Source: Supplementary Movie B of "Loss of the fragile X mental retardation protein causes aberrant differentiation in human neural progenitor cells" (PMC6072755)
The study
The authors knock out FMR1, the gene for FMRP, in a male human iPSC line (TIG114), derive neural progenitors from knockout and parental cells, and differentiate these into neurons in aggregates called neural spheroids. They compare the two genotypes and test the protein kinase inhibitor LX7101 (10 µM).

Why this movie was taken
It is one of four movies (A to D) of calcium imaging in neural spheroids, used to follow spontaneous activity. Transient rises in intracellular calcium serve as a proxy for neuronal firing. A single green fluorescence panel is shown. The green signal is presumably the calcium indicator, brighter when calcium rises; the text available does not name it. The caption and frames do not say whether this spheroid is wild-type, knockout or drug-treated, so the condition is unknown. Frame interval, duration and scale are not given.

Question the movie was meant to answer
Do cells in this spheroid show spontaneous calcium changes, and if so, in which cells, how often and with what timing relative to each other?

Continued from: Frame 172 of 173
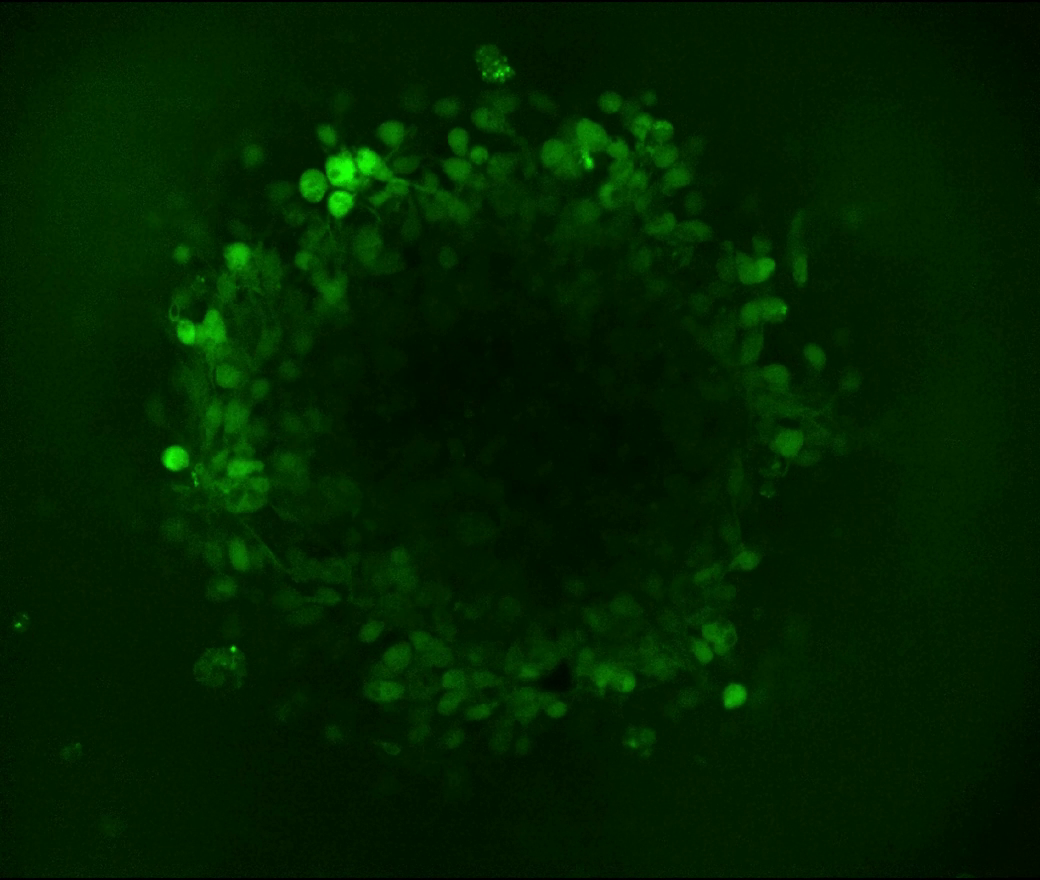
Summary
The spheroid's neurons hold calcium low with pumps and exchangers; firing normally opens voltage-gated channels, so calcium rises quickly and is then cleared. Here about twenty sites show such rises, mostly 10 to 70% above the level just before, and most lose half the rise within 2 to 10 frames. A lower-flank neuron fires near frame 17, in soma and neurite together, then in a run near frames 67, 78, 86, 94 and 100. A lower-rim soma beyond the small dark gap fires repeatedly (frames 34, 43, 49, 117, 156 and 166), with its processes. A core cell flashes at frame 74, two lower-rim somata peak at frames 89 and 99, and a small inner-rim soma fires at frames 126 and 159 and is rising again at the end. Frames 129 to 151 are the quietest. Underneath, most cells fade slowly, probably through bleaching; several core cells and rounded cells lose signal faster, which suggests indicator loss, falling calcium or focal drift as well. Real times are unknown, and because some frames repeat, the recording holds only about 120 distinct images.

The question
The movie answers this well for visible cells. Spontaneous calcium changes occur in rim somata, neurites and at least one core cell. Many sites fire once or twice, while a few repeat at irregular intervals, from about 7 to over 60 frames apart. No network burst appears: at most five of twenty followed sites rise within a few frames of each other, as expected by chance, and average correlation between sites is near zero. Little synchrony has also been reported in intact human cerebral organoids (PMC6739638). Frames 17, 49, 74, 99, 117, 126 and 159 show separate events. The same automated count finds more events in the study's three other spheroid movies, but those differ in brightness and field. Firing itself is inferred, because store release remains possible. Dim, brief, deep or saturated events could be missed, and the unknown condition prevents any genotype or drug conclusion.

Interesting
First, soma and processes rise together in at least three cells: the lower-flank neuron, the soma beyond the gap, and one on the opposite flank near frame 167. The neurite's change is larger than its soma's, perhaps from its surface-to-volume ratio and because the soma is partly saturated. Confidence is high for the shared timing, moderate that action potentials cause it. Faster imaging with sparse labelling, with and without tetrodotoxin or calcium-channel blockers, would test this.

Second, several rounded core cells bright at frame 1 nearly vanish by frame 129, while many rim somata persist, yet a dim core cell fires at frame 74. The bright ones may have begun with high calcium, leaked indicator or left focus. The unequal fading is clear; its cause is uncertain. A calcium-insensitive reference dye, a viability dye and z-stacks would separate these.

Third, the spindle-shaped outer cell loses the signal of its curved, tapering outer half by frame 172, while its inner end stays visible. It could be retracting a process, migrating or tilting out of focus. The shape change is clear, motility a guess. A membrane label, lineage marker and three-dimensional time-lapse would test it.

